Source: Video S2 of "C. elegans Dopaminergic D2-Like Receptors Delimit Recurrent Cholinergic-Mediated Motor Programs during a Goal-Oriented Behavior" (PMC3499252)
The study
The authors use drugs, mutants, calcium imaging and optogenetics to ask how dopamine and acetylcholine signalling interact in the circuits that control male mating.

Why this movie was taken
To record dopaminergic ray neurons in the tail of an immobilised adult male (pha-1; lite-1; him-5 background, transgene rgEx523) while the cholinergic PCB and SPC neurons, expressing channelrhodopsin-2, are stimulated with targeted blue light. The ray neurons carry G-CaMP3 (calcium sensor) and mDsRed (reference for focus and motion artefacts). Top: green channel, G-CaMP3; bottom: red channel, mDsRed, same field. Both are pseudocoloured: blue is baseline, red is maximum fluorescence. Labels mark left Ray 5A, left Ray 7A and the positions of left and right SPC/PCB. The printed clock runs from 0 to 11.82 s (recorded at about 35 frames per second); stimulation is from 4.5 to 10.5 s. No scale bar. The caption does not say whether this male was given retinal, the channelrhodopsin cofactor.

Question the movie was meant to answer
Does ray neuron calcium change when the cloacal neurons are stimulated, and if so, in which labelled cells and when?

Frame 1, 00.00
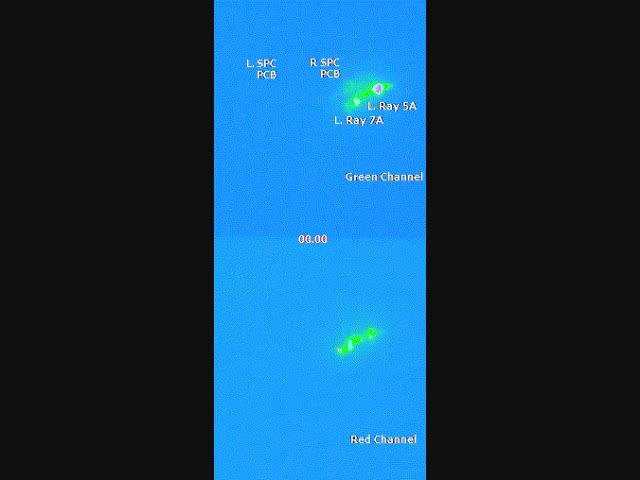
The male tail carries sensory rays that touch the mate, and the A-type neurons of rays 5, 7 and 9 are its dopaminergic ray cells. Around the cloaca, the cholinergic PCB neurons belong to the post-cloacal sensilla, which sense the vulva and drive rhythmic spicule prodding. The SPC neurons instead innervate the spicule protractor muscles and make them contract tonically once the spicules begin to penetrate (PMC4103683). Dopamine from the rays helps limit prodding to the vulva (PMC4103683), probably by restraining cholinergic drive through D2-like receptors, so the question here is whether cloacal activity in turn recruits the dopaminergic cells. Channelrhodopsin-2 will depolarise SPC/PCB, and G-CaMP3 will report calcium in the rays. Loss of LITE-1 removes a major native response to blue light.

At time zero, before stimulation, both labelled left ray neurons are visible. G-CaMP3 is brighter in Ray 5A than in Ray 7A, whereas mDsRed is, if anything, stronger at the corresponding position of Ray 7A. Ray 5A may therefore rest at higher calcium, or be reacting to the onset of imaging light, but differing expression of the two reporters is just as possible. One frame cannot separate these, so the coming 4.5 s must serve as each cell's own baseline. The SPC/PCB positions show no signal of their own, so their activation will have to be inferred.

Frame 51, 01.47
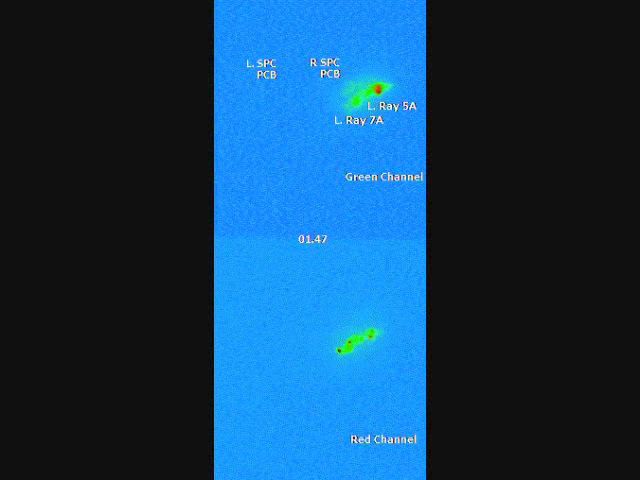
The dopaminergic ray neurons are at rest, with no calcium transient in this part of the pre-stimulus baseline. From about 0.2 s onward, G-CaMP3 stays strongest in left Ray 5A and weaker in left Ray 7A, while mDsRed keeps its pattern and position, so the immobilised tail is holding still and in focus. The apparent difference from time zero appears in both reporters at once and then stops, which points to how the opening frame was rendered rather than to calcium.

Ray 5A's stable excess over Ray 7A weakens the idea that it was caught in a brief burst at imaging onset, since G-CaMP3 would probably have faded noticeably within a second or so. Uneven reporter expression or a steady difference in resting calcium both remain possible. The quiet also suggests that, without a mate touching the rays and before SPC/PCB are driven, neither cell is visibly firing in bursts, though small fluctuations could escape this display.

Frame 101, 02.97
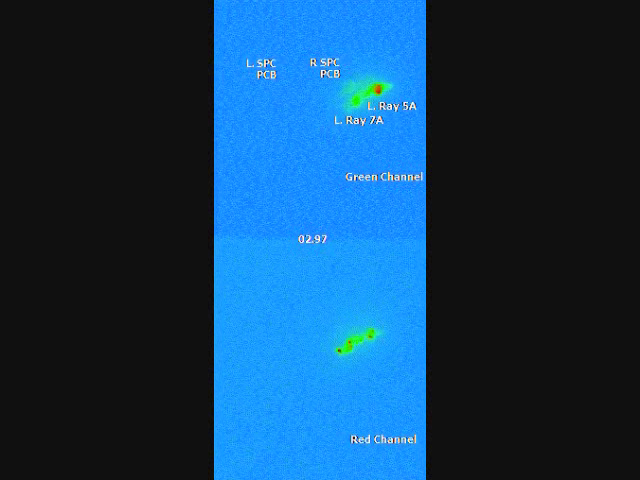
Both dopaminergic ray neurons stay at rest, with no calcium transient in left Ray 5A or left Ray 7A. Ray 7A is flat. G-CaMP3 in Ray 5A, still the strongest, fades very slightly, and mDsRed in the same cell is fading slowly too, so this is probably bleaching rather than a fall in calcium. mDsRed keeps the same pattern and position, so neither movement nor focus drift is hiding a change.

The absence of a rise also bears on the design. The light that excites G-CaMP3 is blue enough to open channelrhodopsin-2 if it reaches SPC/PCB, yet nearly 3 s of imaging has produced no visible recruitment of the rays. Imaging light may therefore drive the cloacal neurons too weakly to matter, although the same result would follow if this male lacked retinal, or if the ray neurons had already settled at a new level when recording began. With about 1.5 s left before targeted stimulation, a later G-CaMP3 change without a matching mDsRed change would stand out clearly against this baseline.

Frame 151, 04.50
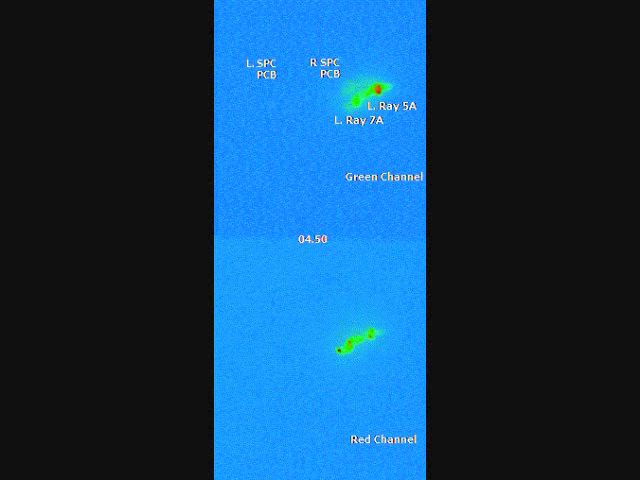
The dopaminergic ray neurons reach the start of stimulation still at rest. G-CaMP3 in left Ray 7A has neither risen nor drifted beyond flicker. In left Ray 5A it has faded by a few per cent of the display scale since recording began, in parallel with mDsRed in the same cell, as expected from slow bleaching. mDsRed holds its position, so the tail remains still and in focus.

The baseline is now complete, with no spontaneous transient visible in either cell after the opening rendering change. Flat calcium need not mean that no dopamine is being released, because many C. elegans neurons signal in a graded way and could release some transmitter tonically at a steady resting level. Ray 5A's gentle fade matters for what follows: without a response it should simply continue downward, so even a small reversal would be informative.

The clock reads 04.50, the stated onset of targeted light, so this frame cannot yet test coupling. If functional, channelrhodopsin-2 should depolarise SPC/PCB within milliseconds, but transmission to the rays, calcium entry and G-CaMP3's own kinetics would probably delay a visible response by tenths of a second or more.

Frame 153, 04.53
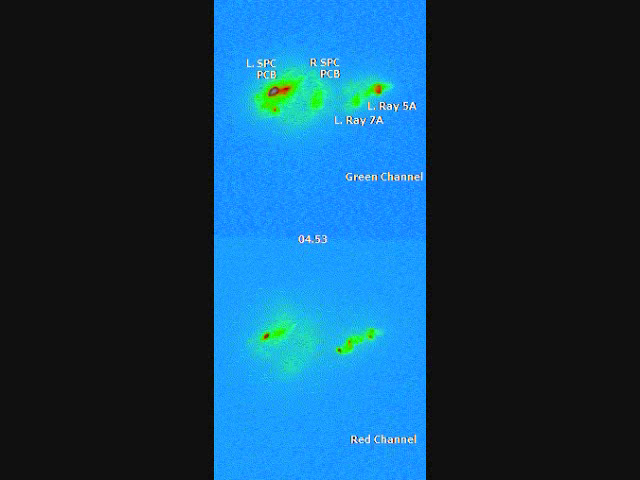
The targeted light has now reached the cholinergic SPC/PCB neurons, and the dopaminergic ray neurons have not yet clearly responded. Signal appears at both SPC/PCB positions within 0.03 s, much stronger on the left, and in both channels, with the brightest left spot in register between them. Such an abrupt two-channel onset points to fluorescence excited by the stimulation beam, perhaps from a fluorescent tag on channelrhodopsin-2 (related males carry a YFP fusion, PMC4103683) plus scatter and autofluorescence. A calcium rise would not appear this fast in both channels. It shows that light arrived, not that the neurons depolarised, which still depends on retinal.

Their earlier darkness suggests that the imaging light was largely kept off SPC/PCB, which better explains the quiet baseline than the weak-drive idea I raised at 2.97 s.

G-CaMP3 in left Ray 5A and left Ray 7A steps up very slightly in the same frame, and so does the surrounding tail and background. This is a faint veil of stray beam light rather than calcium, so a true response must grow beyond this step. One frame is probably too short for synaptic transmission, calcium entry and G-CaMP3 to produce a visible response.

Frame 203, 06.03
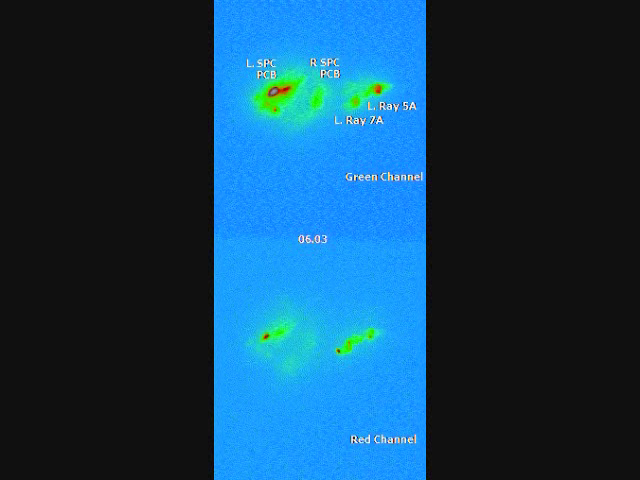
The dopaminergic neuron of left Ray 7A is responding: its calcium has been rising almost since SPC/PCB illumination began. Beyond the small step of stray light at onset, its G-CaMP3 exceeds the resting flicker within about 0.4 s and then climbs steadily to well above rest by 1.5 s. mDsRed there has not brightened and the tail has not shifted, so movement is an unlikely cause, and the beam's own haze is not growing, so stray light is too. Left Ray 5A changes direction: its slow baseline fade stops and G-CaMP3 edges upward while its mDsRed keeps fading. This is small, but fits the start of a weak response.

The SPC/PCB signals diverge. The left core strengthens a little in the green channel while it fades in the mDsRed channel, and the right-hand spot stays level or fades. Beam-excited tag and autofluorescence that bleach would explain the fading parts but not the strengthening core, so some activity-related change there cannot be ruled out.

The delay of tenths of a second suits synaptic or extrasynaptic transmission plus calcium entry and sensor lag. The gradual climb could mean a weak direct input that accumulates, intermediate neurons, or spreading acetylcholine. A response timed so closely to the light makes ineffective channelrhodopsin-2 less likely, though it does not exclude a direct effect of the light.

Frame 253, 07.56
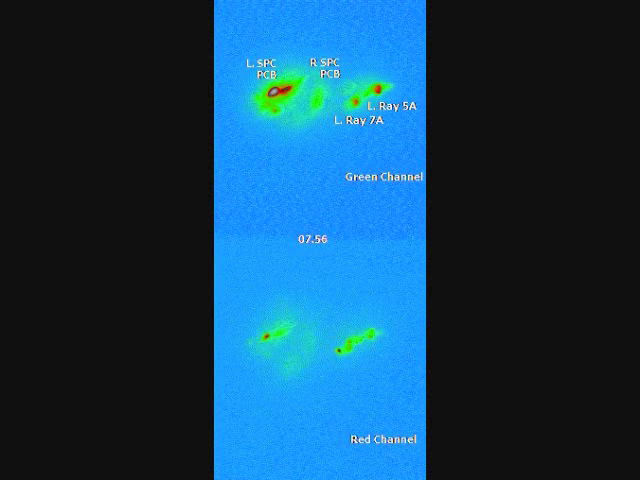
Calcium in the dopaminergic neuron of left Ray 7A keeps climbing, nearly as fast as over the first 1.5 s, and is now far above rest after about 3 s of illumination. mDsRed there does not rise and stays in place. Movement would have altered both reporters, stray excitation light would have stepped up at onset and stayed level, and bleaching would have dimmed the cell. Left Ray 5A is also rising, though only by a small fraction of Ray 7A's gain, while its own mDsRed goes on fading. It is not hidden by the top of the scale, because the left SPC/PCB core is displayed well above it. Both labelled cells therefore seem to respond, Ray 7A strongly and Ray 5A weakly.

GCaMP3 itself settles in under a second (off rate about 1.5 per second at 20 °C, PMC4630588), so a climb lasting 3 s reflects calcium still accumulating under sustained input from SPC/PCB, direct or through other neurons. The movie cannot show the route. If the rise increases dopamine release, D2-like receptors could feed back to restrain the cholinergic drive, probably limiting its spread or duration.

Haze around SPC/PCB keeps fading slightly in the mDsRed channel, so the beam is not brightening.

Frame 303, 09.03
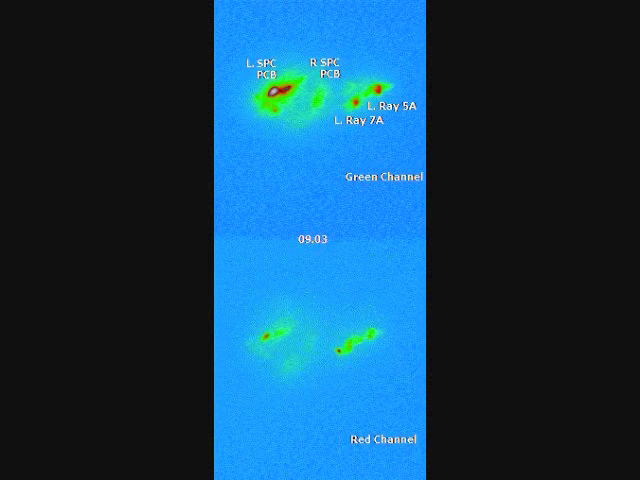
The dopaminergic neuron of left Ray 7A adds more calcium, about 4.5 s into SPC/PCB illumination, but its climb has slowed to roughly half the earlier rate. Its G-CaMP3 centre now nearly matches Ray 5A on the display, with no matching gain in mDsRed and no shift of the tail. Left Ray 5A holds its small gain above rest without adding to it, while its mDsRed continues to fade.

Ray 7A shows no peak and decline, which suits sustained input from the cloacal neurons. In general, channelrhodopsin-2 current falls from its initial peak to a plateau under steady light, and that plateau could still maintain such drive. The slowing probably means that calcium removal is catching up with entry. If dopamine is feeding back through D2-like receptors, it has not visibly ended the response.

Haze around SPC/PCB has not grown while Ray 7A strengthens, so scattered beam light is an unlikely source of the rise. Whether calcium falls after 10.5 s will test its dependence on stimulation.

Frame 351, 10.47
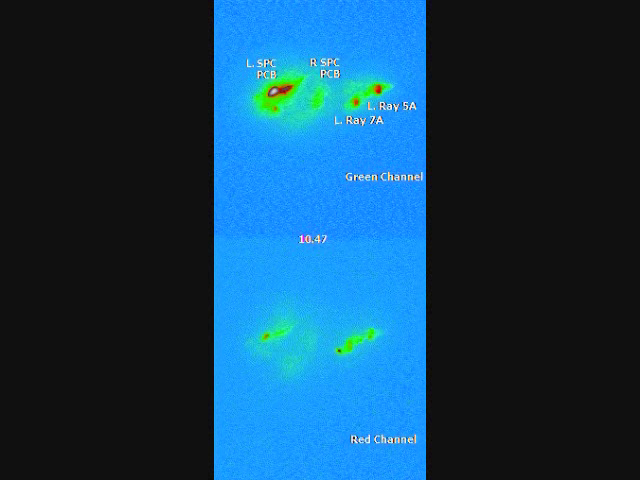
The dopaminergic neuron of left Ray 7A ends the SPC/PCB stimulation with its calcium still raised and now level. Its G-CaMP3 centre stays as strong as at 9.03 s, with no clear further climb or decline, while mDsRed there is steady and in place. Calcium entry and removal have probably come close to balance under continuing drive. The display still has room above Ray 7A, as the brighter SPC/PCB core shows, so this plateau is not simply the top of the scale.

Left Ray 5A rises a little further, against a continuing fade of its mDsRed, and reaches its highest level since the opening frames. Its gain is only about a fifth of Ray 7A's on the display, but it is concentrated at the cell's own centre, so light spilling over from Ray 7A is an unlikely source. Both cells now appear recruited, unequally.

The beam is still on at 10.47 s, as the SPC/PCB signal shows, and dopamine feedback, if present, has not visibly ended either response. A fall after 10.5 s would support dependence on stimulation. Only a comparison without retinal could exclude a slow effect of the light itself, since loss of LITE-1 may not remove every light response.

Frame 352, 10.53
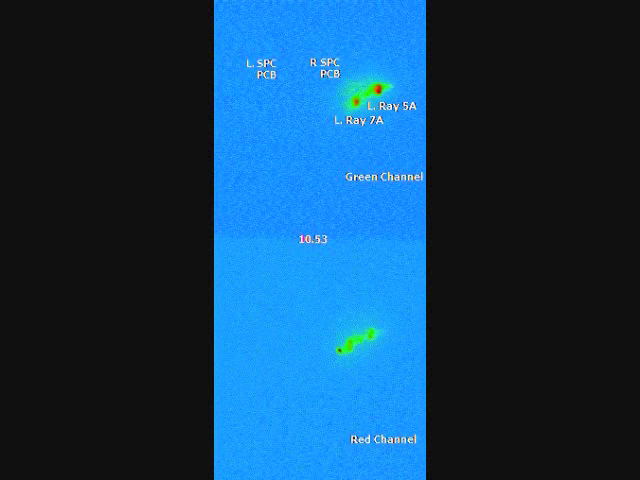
The blue light has stopped driving the cholinergic SPC/PCB neurons, but the dopaminergic neuron of left Ray 7A still holds most of its raised calcium. All signal at the SPC/PCB positions disappears from both channels within 0.06 s, far too fast for calcium clearance or G-CaMP3 decay. The beam therefore excited that fluorescence. Its loss cannot say whether calcium in those cells had also changed, because any sensor there goes dark with the beam.

G-CaMP3 in Ray 7A drops at once by roughly an eighth of its total rise, and the surrounding tail drops with it, as expected when a veil of scattered beam light is removed. The large remainder stays well above the pre-stimulus level, so Ray 7A's rise is mostly calcium. Ray 5A loses only a little and also remains above its pre-stimulus level. mDsRed stays in place, which rules out a shift of the tail.

Channelrhodopsin-2 generally closes within tens of milliseconds, whereas calcium removal and G-CaMP3 unbinding take longer, so persistence this soon is expected even if the cloacal drive has ended. It cannot yet show whether Ray 7A's activity outlasts its input; the remaining 1.3 s may.

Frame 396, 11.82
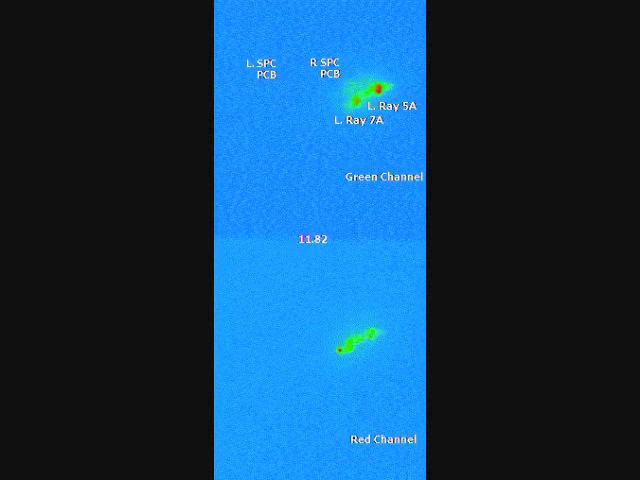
Calcium in the dopaminergic neuron of left Ray 7A falls once SPC/PCB stimulation has ended. Its G-CaMP3 centre weakens steadily over about 1.3 s, starting within the first few tenths of a second, and loses about a third of the elevation that remained after the beam went off. mDsRed there fades only slightly and stays in place, so loss of focus or movement is unlikely. Left Ray 5A also turns downward, about twice as fast as its pre-stimulus fade, which supports its small rise having been a response.

GCaMP3 alone should lose half its signal in about 0.5 s at 20 °C (from its off rate, PMC4630588), so this slower fall suggests that calcium itself is cleared over seconds, or that some drive to Ray 7A outlasts the light. Recovery is incomplete when recording ends.

A rise during illumination and a decline afterwards support dependence on the stimulus, and argue against slow drift or lasting self-sustained activity. This one male therefore suggests that cloacal cholinergic activity can excite Ray 7A strongly and Ray 5A weakly, which could let dopamine restrain the circuit during prodding. The movie shows neither dopamine release nor the synaptic route, and a no-retinal control is still needed to exclude a direct light effect.

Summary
In the male tail, cholinergic PCB neurons at the cloaca help sense the vulva and drive spicule prodding, and SPC neurons make the protractor muscles contract as the spicules penetrate, while dopaminergic ray neurons limit prodding to the vulva (PMC4103683). This movie tests whether cloacal activity recruits those ray neurons. From about 0.2 to 4.5 s, left Ray 7A rested with flat G-CaMP3, and left Ray 5A faded slightly with its mDsRed. By 4.53 s the stimulating light had reached the SPC/PCB positions, where fluorescence appeared abruptly in both channels and a faint veil of stray light crossed the rays. Ray 7A then responded: G-CaMP3 exceeded flicker within about 0.4 s, was clearly raised by 6.03 s, climbed further to 7.56 s, and levelled from about 9 to 10.5 s. Ray 5A reversed its fade and rose by about a fifth as much. mDsRed did not rise or shift with either cell. The SPC/PCB signal vanished by 10.53 s, but most of Ray 7A's rise remained, then fell by about a third by 11.82 s, while Ray 5A also declined. The simplest reading is that cloacal neurons excite Ray 7A and, weakly, Ray 5A, directly or through other cells, which could recruit dopamine as a brake during prodding. Dopamine release and its effects were not seen.

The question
Largely answered for this male. Calcium rises in left Ray 7A during stimulation: compare 4.50 s (rest), 6.03 s (clear rise), 7.56 s (higher), 10.47 s (plateau) and 11.82 s (partial fall). Most of it persists at 10.53 s, after the beam signal vanished, which limits scattered light to roughly an eighth of the rise. Left Ray 5A shows a small rise during stimulation and a decline afterwards, against a steady fade of its mDsRed; this is probably real but needs repeats. The movie does not show that SPC/PCB caused these changes. It covers one male and one stimulation, without a shown no-retinal control, and light acting directly on the tail remains possible.

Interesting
First, Ray 7A starts to respond within tenths of a second but takes about 1.7 s to reach half its plateau, and falls by only about a third in 1.3 s. GCaMP3's off rate (about 1.5 per second at 20 °C, PMC4630588) seems too fast to explain the fall alone. Indirect input, lingering acetylcholine or slow calcium clearance could do so. I am fairly sure of the time course, less so because the display scale is not linear, and unsure of its cause. Brief and long pulses, with receptor or synaptic-release mutants, would help.

Second, Ray 5A has much stronger resting G-CaMP3 than Ray 7A, without a matching mDsRed excess, and rises far less. It is not at the top of the display. It may hold higher resting calcium, which leaves the sensor less range, or receive weaker cloacal input, but uneven expression is equally plausible. Ratio imaging in many males, with calcium calibration, would separate these.

Third, the left SPC/PCB core strengthens in the green channel from light onset to 10.47 s while the same spot fades in the mDsRed channel and the right-hand spot fades. A sensor expressed there could be reporting calcium, since the beam's onset and offset would gate any fluorophore. A channelrhodopsin tag or a slight focus change is also possible, and confidence is low. Males expressing only channelrhodopsin-2, with and without retinal, would test it.

